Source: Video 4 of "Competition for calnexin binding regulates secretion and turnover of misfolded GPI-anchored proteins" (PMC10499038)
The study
The authors use cultured mammalian cells to ask what controls how misfolded GPI-anchored proteins are held in, or leave, the endoplasmic reticulum (ER). Their main model protein is PrP*, a misfolding mutant (C179A) of prion protein.

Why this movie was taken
It follows PrP* in living cells while a second protein, CD3δ, begins to be made. CD3δ made without its partner subunits does not finish folding; it binds the ER chaperone calnexin and is normally disposed of by ER-associated degradation. Normal rat kidney (NRK) cells stably expressing YFP-PrP* and a Golgi marker were transiently transfected with CD3δ-CFP. Three cells are shown in columns (cell 1, 2, 3). Rows from top: YFP-PrP* (green), CD3δ-CFP (grey), FusionRed-SiT, the Golgi marker (red), and the merge. Spinning disk confocal; one image every 15 min, starting 2 h after the transfection mix was added; printed clock 0 to 210 min. Scale bar 10 µm.

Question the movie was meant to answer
Do the level and location of YFP-PrP* change over time in cells newly expressing CD3δ-CFP, and if so, how does this relate to the CD3δ-CFP signal?

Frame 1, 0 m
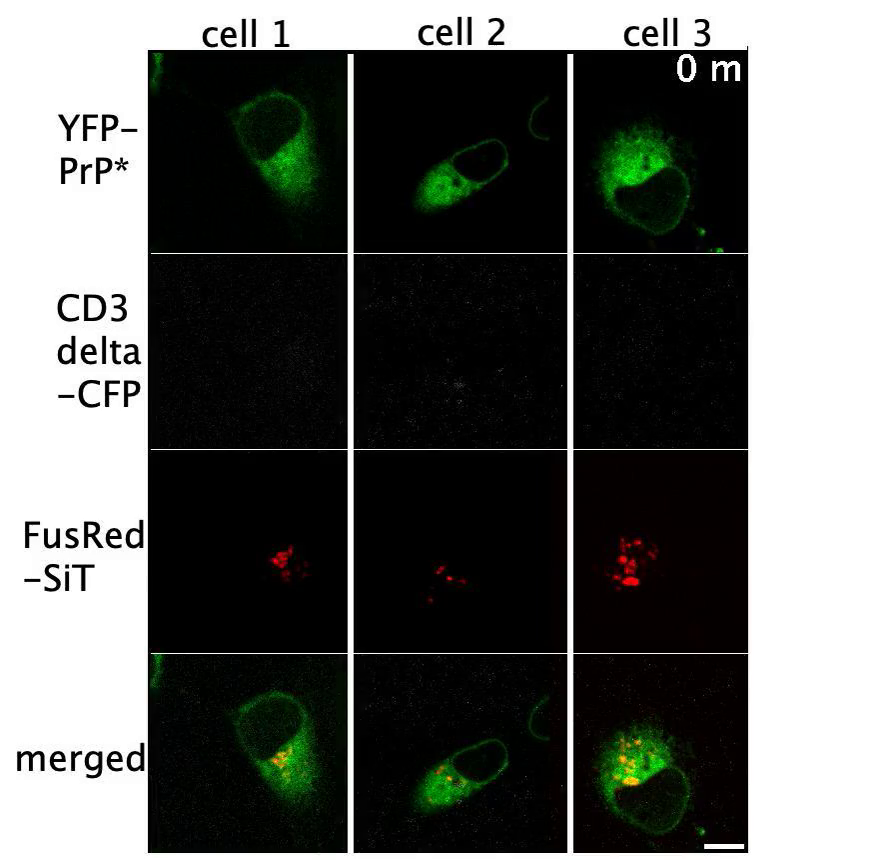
These NRK cells are holding a misfolded, GPI-anchored protein in the ER before a second ER client has appeared. PrP* lacks a cysteine needed for prion protein's single disulfide bond, so it cannot fold natively. From other work, it is mostly retained in the ER in association with chaperones including calnexin. It is a poor substrate for ER-associated degradation, leaks slowly to lysosomes at steady state, and is released within minutes by acute ER stress through the Golgi and, briefly, the plasma membrane [PMC4121523, PMC6541436]. CD3δ made without its partners also engages calnexin, so its synthesis tests whether a new client alters PrP* retention, by competing for chaperone or by loading the ER more generally.

At 0 min, 2 h after the transfection mix was added, PrP* marks the nuclear envelope and the dense ER beside the nucleus in all three cells, with no distinct plasma membrane outline. CD3δ-CFP is at background, so little or none has accumulated yet. SiT marks Golgi elements beside the nucleus. PrP* over them is about a quarter brighter than in the adjoining ER in cells 1 and 3, and no brighter in cell 2. A small Golgi pool from steady-state export is possible, but dense ER around the Golgi could give the same picture. This is each cell's baseline.

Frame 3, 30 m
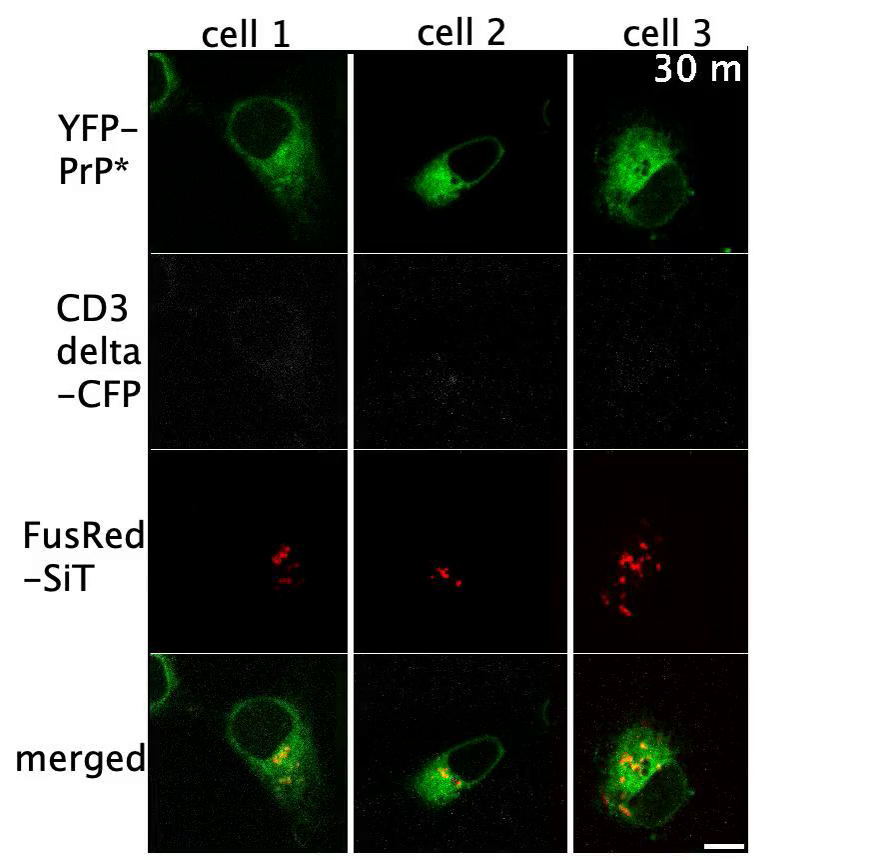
Cell 1 is probably starting to accumulate CD3δ in its ER, about 2.5 h after the transfection mix was added. A very faint CD3δ-CFP signal now traces its nuclear envelope and the ER beside the nucleus, where an unassembled membrane subunit should be held. Spillover from YFP is an unlikely source, because PrP* in this cell is no brighter than at the start. Cell 3 has at most a trace of CD3δ, and the weak spot in cell 2 was already there at 0 min, so neither is clearly expressing yet.

PrP* remains mainly in the ER in all three cells, with no plasma membrane outline. In cell 1 it looks somewhat dimmer and patchier, with small concentrations near SiT-marked Golgi elements. That could be a first trickle of export, but a shift in the focal plane would look similar. The Golgi elements rearrange without dispersing widely. So far, this low CD3δ level has not been accompanied by bulk PrP* release.

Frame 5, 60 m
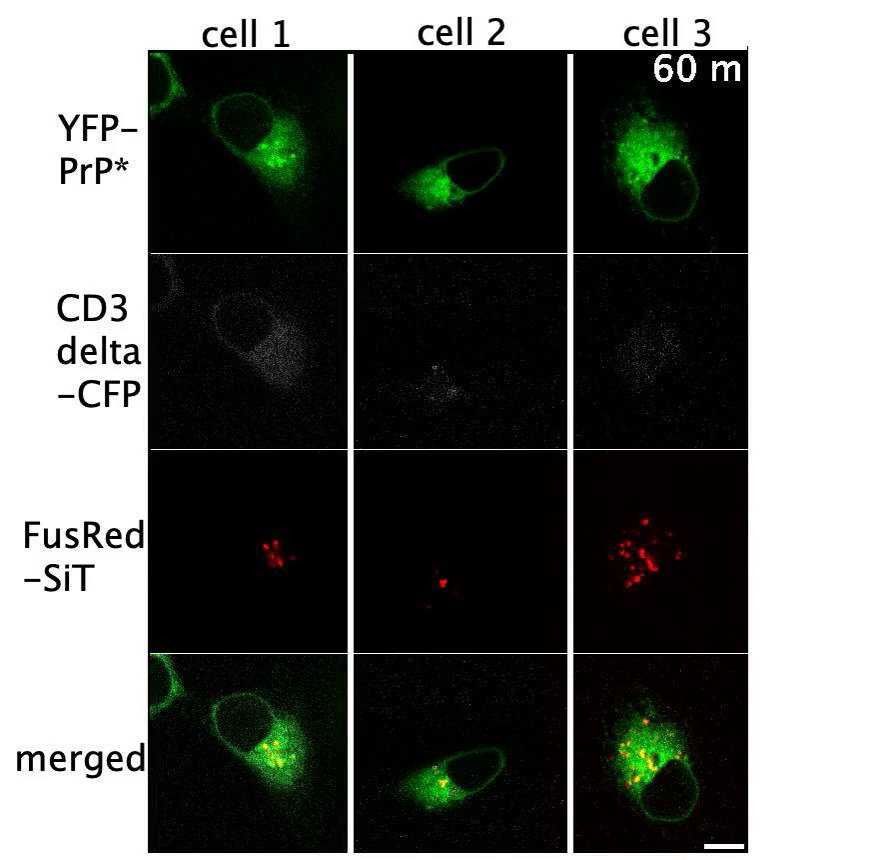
Cell 1 now appears to be sending some of its PrP* from the ER to the Golgi as CD3δ builds up. CD3δ-CFP rises through 45 min and by 60 min clearly fills the nuclear envelope and the ER beside the nucleus. PrP*, meanwhile, gathers into bright spots on SiT-marked Golgi elements, where it is about 1.6 times as bright as in the adjoining ER. CD3δ shows no matching enrichment, so PrP* seems to be leaving selectively while the new client stays behind. Competition for calnexin could loosen PrP* retention in this way, but so could a broader folding load; the movie cannot separate them. The surrounding ER is no dimmer than at 0 min, so the amount exported is still small.

Cell 2 shows an early sign too: since 0 min PrP* has risen from level with the adjoining ER to about 1.5 times it at its one main Golgi element, although its CD3δ is only a weak signal beside the nucleus. Cell 3 has faint, diffuse CD3δ at a similar level but no such enrichment. Early release therefore does not simply follow the visible CD3δ level. A neighbour at the edge of cell 1's panel is also gaining CD3δ, and its nuclear envelope is still bright with PrP*. No plasma membrane outline has appeared.

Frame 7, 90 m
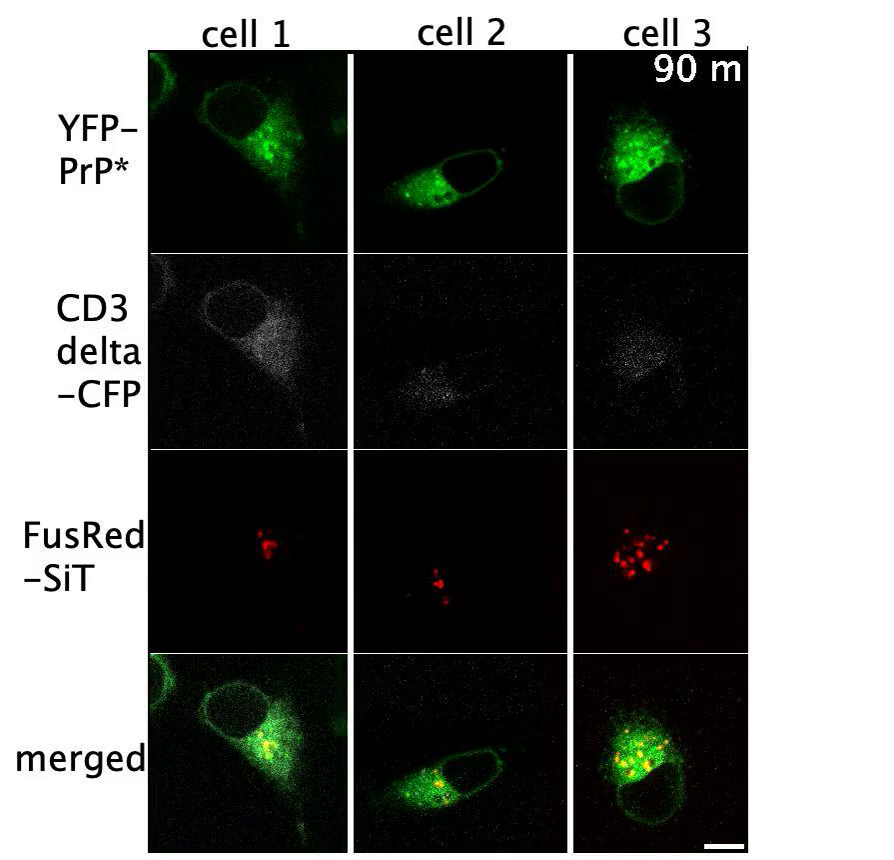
PrP* continues to collect at the Golgi in cells 1 and 2, and cell 3 is beginning to follow. In cell 2, CD3δ is now clear, though weak, beside the nucleus; its smooth PrP* becomes grainy, and the brightest patch lies on the main Golgi element, with another bright spot well away from SiT. In cell 3, CD3δ builds to a similar low level, its PrP* nuclear envelope dims a little, and spots begin to stand out at SiT-marked elements, though they are only about a quarter brighter than the adjoining ER.

Cell 1, the earliest strong expresser, has more CD3δ, a slightly dimmer PrP*-marked nuclear envelope and ER, and persistent Golgi-region spots. Some PrP* spots, from 75 min, lie apart from the main SiT cluster; these could be pre-Golgi intermediates, transport carriers or endolysosomes. Dimming alone could include bleaching or focus drift, but redistribution into spots fits export better. CD3δ remains diffuse and ER-like, so the ER still appears to retain this client. Most PrP* also remains there, with no clear surface outline.

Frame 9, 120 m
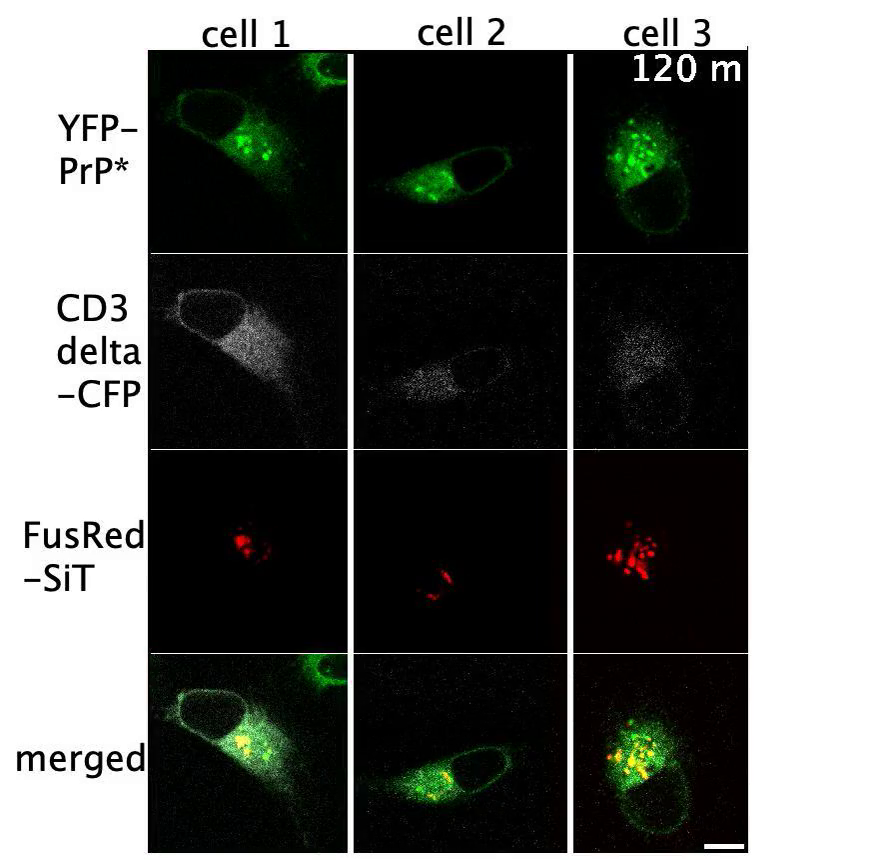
PrP* continues to drain from the ER into post-ER compartments while CD3δ accumulates behind it. In cell 1, CD3δ-CFP strengthens through 105 min and by 120 min strongly marks the nuclear envelope and surrounding ER. PrP* in the perinuclear ER is now somewhat below its starting level, and a few large bright spots stand out. Some coincide with SiT-marked Golgi; others, lacking much SiT, could be pre-Golgi intermediates, carriers or endolysosomes.

A neighbour that entered beside cell 1 at 105 min has no detectable CD3δ and keeps bright, ER-like PrP*. Although only partly in view, it argues against strong bleaching and fits a link between PrP* loss and CD3δ expression.

Cell 3 has joined the export: between 90 and 105 min its PrP* sharpened abruptly onto SiT-marked elements, and by 120 min its ER has dimmed. Cell 2 now shows PrP* patches on its Golgi elements at about 1.7 times the adjoining ER, with CD3δ faintly tracing its nuclear envelope and much PrP* still in the ER. On the displayed scale, cells 2 and 3 carry similar CD3δ, well below cell 1. No cell shows a clear surface outline. That does not exclude surface passage: from other work, only about 4% of PrP* is at the surface at steady state although most molecules pass through it [PMC6541436].

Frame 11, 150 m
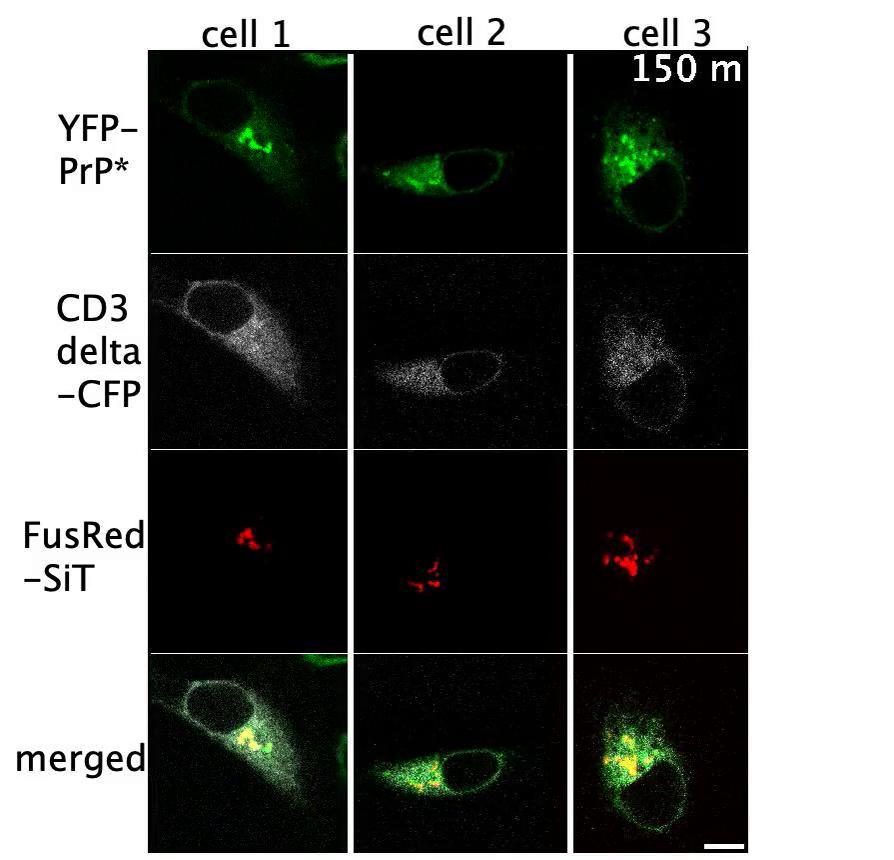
Cell 1 has now lost about half of its ER PrP*. The perinuclear ER falls to a little under half of its starting brightness and the nuclear envelope also fades, while the bright patches become a compact, connected shape largely coinciding with SiT-marked Golgi, where PrP* is probably passing through. Part of this shape has little SiT and may be a pre- or post-Golgi compartment. The Golgi pool does not grow enough to balance the ER loss, suggesting onward transport and perhaps lysosomal degradation, though neither is directly marked. Diffuse PrP* still makes up much of the cell's signal. CD3δ stays high and ER-like, rising only a little over this half hour.

Cells 2 and 3 are gaining CD3δ quickly, each nearly doubling since 120 min, and it now outlines both nuclear envelopes. Cell 2's PrP* dims, and its brightest patches lie on Golgi elements at about 1.7 times the adjoining ER, much as in cell 3. Cell 3 also has small PrP* spots away from the Golgi, but similar specks surrounded it before export began, so they are not clearly export products. Both cells still keep PrP* in the ER, and none has a continuous surface outline.

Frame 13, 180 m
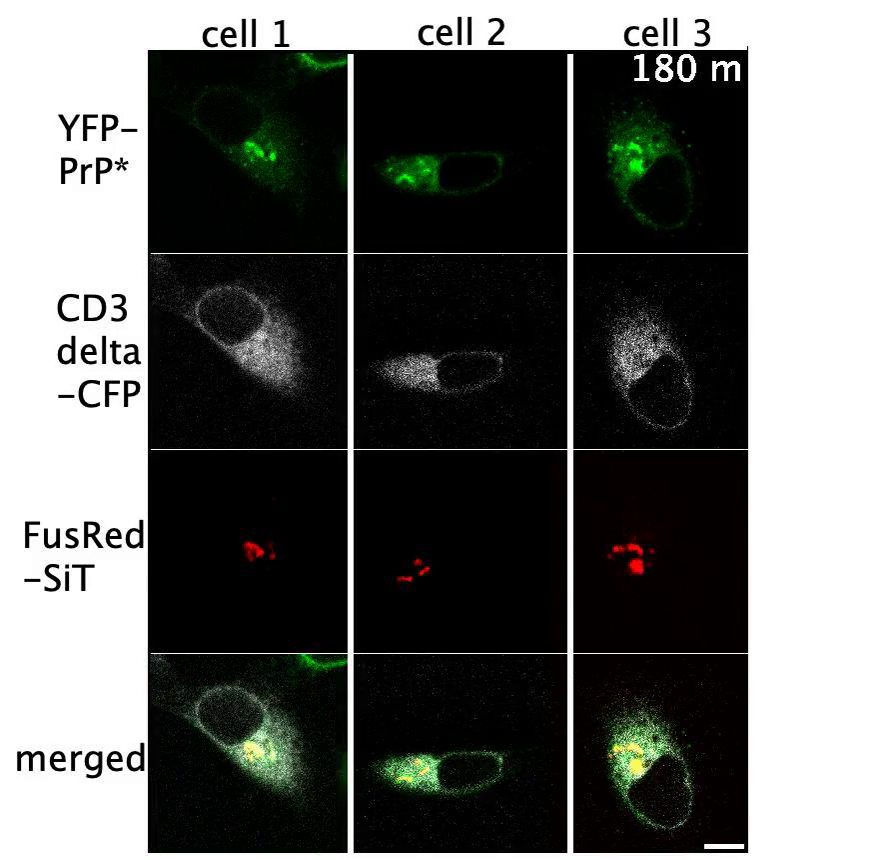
All three cells now hold PrP* mainly at the Golgi against a dimmer ER. In cell 2, CD3δ strengthens in the perinuclear ER, and PrP* sharpens further into bright elongated patches that match SiT-marked elements, as its nuclear envelope signal weakens. This continues the Golgi enrichment already present at 120 min; it stands out more partly because the ER around it has fallen to roughly two thirds of its starting brightness.

Cell 1's nuclear envelope keeps only about a third of its starting PrP*, and its perinuclear ER just under half. Its Golgi patches are about a sixth dimmer than at 150 min but occupy a similar area, so the Golgi pool is being roughly maintained: supply from the shrinking ER pool nearly matches onward transport. CD3δ is ER-like and has risen again, and the neighbour without detectable CD3δ keeps bright PrP*, so bleaching remains an unlikely main cause.

In cell 3, CD3δ rises steeply to a level similar to cell 2's, and PrP* consolidates at the Golgi, now about twice as bright as the adjoining ER, while that ER dims about as much as cell 2's. These two cells have followed closely similar CD3δ courses and have lost similar fractions of ER PrP*. Both still hold some PrP* in the ER, and no surface outline is clear.

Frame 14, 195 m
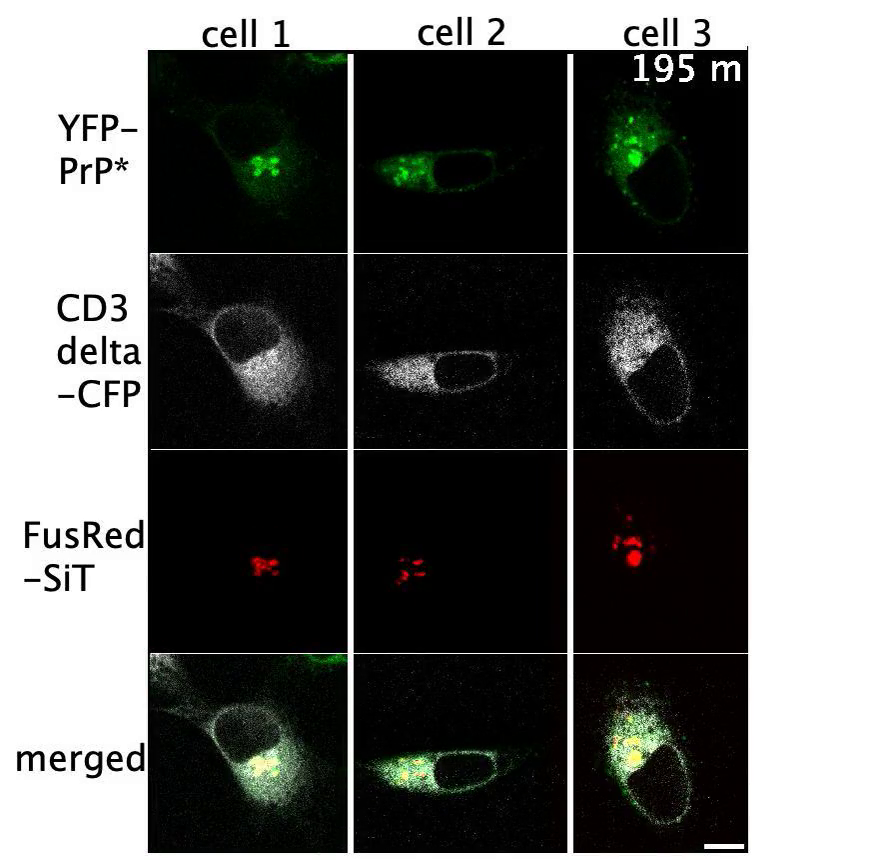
Cell 1's Golgi still holds a PrP* pool although its ER has lost more than half of its PrP*. The bright patches form a compact, lobed cluster that largely matches SiT and is as bright as at 180 min, so residual ER supply probably balances exit. The PrP* nuclear envelope is barely visible, but CD3δ also outlines it less sharply and hazes the nucleus, so part of this faintness is a shift in the focal plane.

A strongly CD3δ-positive neighbour edging into view beside cell 1 has almost no visible PrP*, whereas the CD3δ-negative neighbour, now barely in view, still shows PrP*. Until 105 min a cell on that same side had a bright PrP* nuclear envelope and rising CD3δ; if it is the same cell, it too has lost its PrP* as CD3δ accumulated.

CD3δ rises by about a quarter in both cells 2 and 3. In cell 2 the Golgi elements rearrange and PrP* appears as rounder spots, many at SiT. Cell 3 keeps PrP* at its large Golgi element. In both, small PrP* puncta lie just outside the nuclear envelope near the cell edge; they could be carriers, endosomes or patches at the surface. CD3δ stays ER-like throughout, and no continuous surface outline is clear.

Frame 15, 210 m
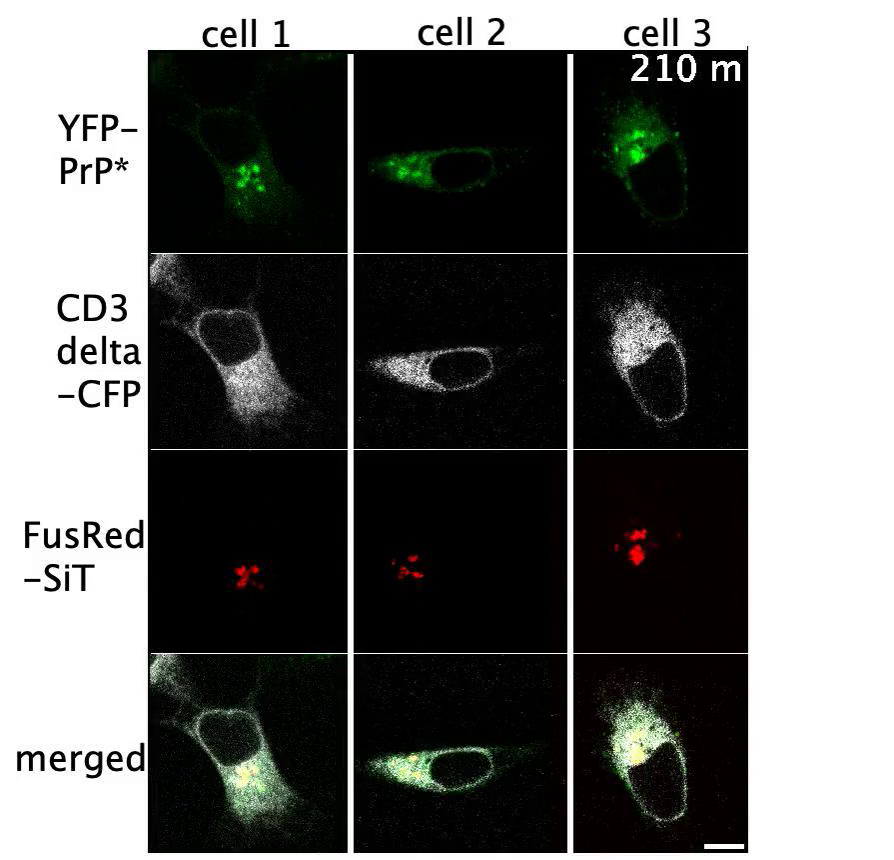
The cells end the movie with PrP* still at the Golgi while CD3δ stays in the ER; the last 15 min bring little new redistribution. In cell 1, PrP* remains concentrated in a lobed cluster that largely follows the SiT-marked elements, with a few SiT-poor spots alongside. Its PrP* nuclear envelope is traceable again as the nuclear rim comes back into sharper view, and the perinuclear ER keeps roughly two fifths of its starting signal, so depletion is strong but incomplete. Because these cells express PrP* stably, new synthesis probably keeps feeding this smaller ER pool and the Golgi.

In cell 2, PrP* spots follow the rearranged Golgi elements, and in cell 3 the main patches match its more compact Golgi; each keeps about half of its starting ER signal. Small PrP* puncta persist near the edges of both cells. CD3δ is still rising in all three cells.

Across the movie, every cell that gains CD3δ loses ER PrP* and concentrates the remainder at the Golgi. The loss is deepest in cell 1, the earliest strong expresser; cells 2 and 3, with similar CD3δ courses, lose similar amounts, although Golgi enrichment begins earlier in cell 2. This supports client-induced release, but does not separate calnexin competition from general ER stress, or show PrP*'s final destination.

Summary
NRK cells hold PrP* in the ER, probably with help from chaperones such as calnexin, until newly made CD3δ accumulates there. At 0 min PrP* marks the nuclear envelope and perinuclear ER of all three cells, and CD3δ is at background. Cell 1 probably begins accumulating CD3δ by 30 min. By 60 min CD3δ fills its ER and PrP* concentrates at SiT-marked Golgi elements. Cells 2 and 3 gain CD3δ later, on similar courses. Cell 2 shows mild PrP* enrichment at its Golgi by 45 to 60 min, clear by 90 to 120 min; cell 3 redistributes sharply between 90 and 105 min. As export proceeds, ER PrP* falls, to about 40% of its starting brightness in cell 1 and about half in cells 2 and 3. The Golgi pool does not grow enough to balance this, and total PrP* falls by roughly a third or more in each cell, so PrP* probably moves onward and is degraded, by precedent in lysosomes [PMC4121523]. CD3δ stays ER-like and rises throughout, so export appears selective.

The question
Yes: as CD3δ-CFP rises, ER PrP* falls and the remainder shifts to the Golgi and other spots. Cell 1 shows this best (0, 60, 120 and 180 min): it leads in CD3δ and loses most ER PrP*. Cells 2 and 3 have similar CD3δ and similar ER loss (compare 120 and 180 min), which fits a dependence on the client, but cell 2's Golgi enrichment starts when its CD3δ is barely detectable, so the order of events is not resolved there. The CD3δ-negative neighbour that keeps bright PrP* from 105 to 180 min argues against bleaching. In the study's Video 2, PrP* in a cell without CD3δ, though in bafilomycin, stays largely in the ER for 4 to 5 h. The movie answers the descriptive question clearly, but the cause only partly. Three cells, no control-protein transfection and no chaperone readout cannot separate calnexin competition from general ER stress. PrP*'s final destination is unmarked.

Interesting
1. Cells 2 and 3 redistribute PrP* by 120 min with less than half the displayed CD3δ of cell 1. Retention capacity may be nearly saturated and differ between cells. Confidence is moderate to low, with so few cells and display scales that may differ. Test: titrate CD3δ with an inducible promoter, measure release per cell, and ask whether extra calnexin raises the threshold.

2. Some PrP* spots lack SiT (cell 1 at 120 min; near the edges of cells 2 and 3 at 195 to 210 min). They could be ER exit sites, pre-Golgi intermediates, carriers, endolysosomes or surface patches. I am fairly sure they exist, but specks around cell 3 were present before export, so not all need be products of release. The lack of a surface outline is not evidence against surface passage: in the study's Video 3, released PrP* gives antibody uptake without a clear YFP outline. Test: co-image Sec31, ERGIC-53 and LAMP1, add bafilomycin, and label surface PrP* with antibody.

3. Cell 3's Golgi elements, most scattered at 45 to 60 min, become a compact cluster by 180 to 210 min, tighter than at 0 min. Cargo arrival might promote coalescence, but focus or cell shape could explain it. Confidence is low. Test: volumetric imaging with a control plasmid and with CD3δ in cells lacking PrP*.

